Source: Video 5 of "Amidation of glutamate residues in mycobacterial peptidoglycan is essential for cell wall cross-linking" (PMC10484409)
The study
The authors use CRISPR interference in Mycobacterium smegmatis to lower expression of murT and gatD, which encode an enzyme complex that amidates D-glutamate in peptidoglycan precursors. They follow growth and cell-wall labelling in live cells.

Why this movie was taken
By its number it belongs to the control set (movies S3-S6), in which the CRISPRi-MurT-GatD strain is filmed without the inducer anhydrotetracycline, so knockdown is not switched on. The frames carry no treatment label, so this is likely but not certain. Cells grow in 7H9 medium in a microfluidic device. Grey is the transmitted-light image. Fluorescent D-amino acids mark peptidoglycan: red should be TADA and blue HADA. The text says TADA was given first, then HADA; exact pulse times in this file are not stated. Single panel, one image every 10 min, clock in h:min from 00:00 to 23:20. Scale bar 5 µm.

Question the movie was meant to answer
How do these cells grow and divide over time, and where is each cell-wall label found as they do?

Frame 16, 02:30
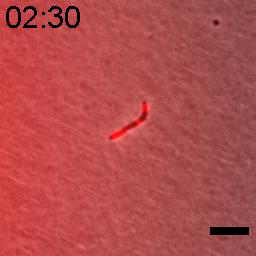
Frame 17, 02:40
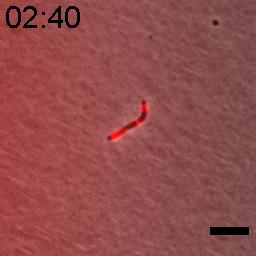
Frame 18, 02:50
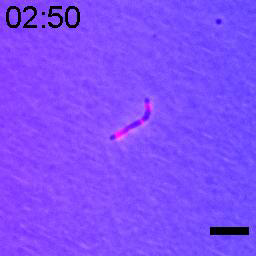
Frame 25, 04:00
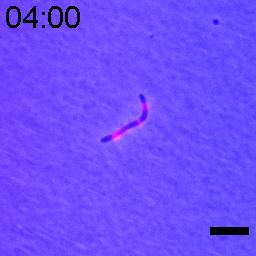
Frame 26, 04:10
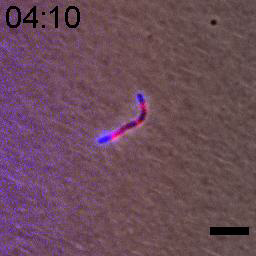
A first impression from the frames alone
Both pulses leave a dark tip too long for growth since washout, suggesting an inert polar cap with insertion just behind it. Seen: about 10-20 min after TADA starts to leave, each tip is already dark over roughly half a micrometre, although the tips had advanced only about 0.6 µm/h or less. After HADA washout the same happens: by 04:20 the tips are dark over about 0.4 µm while the whole cell gained only about 0.2 µm in 10 min. Inference: the outermost cap may take up little of either probe, with insertion just behind it. An inert cap of about 0.4-0.5 µm would also explain why HADA meets TADA without a visible gap: most of the 0.6 µm cap present when HADA arrived would be carried forward, leaving only 0.1-0.2 µm of unlabelled wall, below the blur. The earlier explanation, HADA exchange into recent wall, is then not required. Subpolar insertion is known in mycobacteria; the repeat in one cell and the link to the missing gap are the new points.

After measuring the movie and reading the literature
Dark bacterial tips mostly reflect ordinary new growth
After each dye leaves, the dark tips of this growing bacterium are about as long as its measured tip growth plus image blur, so a long inactive cap at the tip is not needed, although a very thin one cannot be ruled out.

Three tests the claim needs could not be run: raw fluorescence, exact valve times, and a pre-labelled tip. The growth zone's position is therefore untested; I can only ask whether the dark tips are longer than growth allows.

A mycobacterium elongates at its poles. When a fluorescent D-alanine is withdrawn, later wall is dark, so a growing cell soon has a dark tip. The first reader judged these tips too long and proposed an inert 0.4-0.5 µm cap.

The dark tips are real at both founder poles. After TADA they measured 0.29 µm at both poles at 02:30 and 0.51 and 0.38 µm at 02:40. Growth had been underestimated: half the cell's length gain since 02:10 was 0.35 and then 0.50 µm. I then measured each tip's own advance by registering the background. Synthetic cells labelled to the tip read 0.11-0.18 µm; a 0.45 µm cap reads 0.38. TADA edge minus advance was at or below 0.18 µm in 4 of 8 poles at frame 16, 6 of 8 at frame 17 and 8 of 8 at frame 18, and never reached 0.38.

HADA gives a second test. In the first clear image, label lies within 0.06-0.26 µm of the tip in 8 of 8 poles of four uninduced cells, though glow flatters this frame. In the two fast cells, 4 of 4 dark tips extrapolate to zero at frames 25.2-25.5, the washout. The inferred length at washout excludes the cap value in 5 of 8 poles; three poles in slower Videos 3 and 4 do not exclude it.

Other results also cut against me. At frame 28, 3 of 8 HADA excesses were above blur (0.29, 0.31, 0.38 µm). The lower pole here gave 0.38 at frame 27 and 0.32 at frame 36. TADA back-fits reach zero before washout. Codec blocks, clipping for 70-80 min and changing growth speed can explain these, but so could a thin dim tip of about 0.15-0.2 µm.

The proposed link to a missing TADA-HADA gap is unsupported, because the gap could not be measured reliably. Exchange into recent wall stays open.

The source paper already treats unlabelled polar extension as growth (Figure 3I-J); Figure S3-II shows this cell, uninduced, and S4 the knockdown. García-Heredia et al. used a 15 min pulse and chase to the same end; Meniche et al. on subpolar addition could not be opened. I conclude ordinary polar growth, with a large inert cap unlikely rather than excluded at every pole.

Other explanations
1. Inert cap of 0.4-0.5 µm taking up neither probe (about 5%). Against: HADA near the tip in 8 of 8 poles at frame 26; HADA bootstrap below the cap value in 5 of 8; TADA excess below it in 8 of 8 at frames 16-18. For: 3 of 8 HADA intervals reach 0.38, and isolated excesses of 0.38 occur (main lower frame 27, Video 4 upper frame 28).
2. A thin or merely dimmer tip, about 0.15 µm or less (maybe up to 0.2), in addition to growth (about 30%, overlapping the main explanation). Not resolvable here.
3. Pure overlay, clipping or codec artefact as the sole cause (about 7%). Against: the dark tips lengthen for over an hour with the tips. For: blur and colour blocks add about 0.1-0.2 µm.
4. Inert cap explains a missing TADA-HADA gap. Untested in effect: the gap measurement was unstable (-0.19 to +0.42 µm at frames 28-30 in this cell; -0.99 to +0.10 elsewhere because of HADA glow). Exchange of HADA into recent wall or a graded growth zone is therefore neither shown nor excluded.

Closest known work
PMC10484409 (source, opened): same dark polar extension, used as growth; no cap considered.
PMC6191288 García-Heredia 2018 (opened), nearest opened paper: M. smegmatis given RADA for 15 min, washed, grown 0 or 15 min; expansion restricted to the poles, faster at the bright one. Same principle and time scale; one probe, population averages. It also reports L,D-transpeptidase and cytoplasmic uptake routes. What is left as new here is only an upper limit on a cap in 4 cells from low-resolution movies.
PMC5596344 Botella 2017 (opened): sequential two-colour FDAA labelling, super-resolution; no washout-tip timing in the passages read.
PMC6978421 Hannebelle 2020 (opened): AFM of per-pole growth with fiducials outside discrete polar zones; no FDAA cap test in the passages read.
PMC9678360 (opened): pulse-chase measure of growth at each pole.
PMC6644302 (opened): 'polar or subpolar zones', citing Meniche 2014.
PMC4128124 Meniche 2014, subpolar addition of new wall (not in the open collection): known by title and citation only.

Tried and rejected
Dust tracking failed in coloured frames and was replaced by half the cell gain, then by background registration (correlation about 0.9, but 0.68-0.74 in later frames of Video 4, so that movie is weaker; tip advance also includes any sliding or bending). The TADA-HADA gap was unstable. Linear back-extrapolation is unreliable when growth changes speed. Tracing in knockdown Videos 7 and 8 jumped and was not used. An earlier draft said 7 of 8 poles excluded the cap; the intervals support 5 of 8.

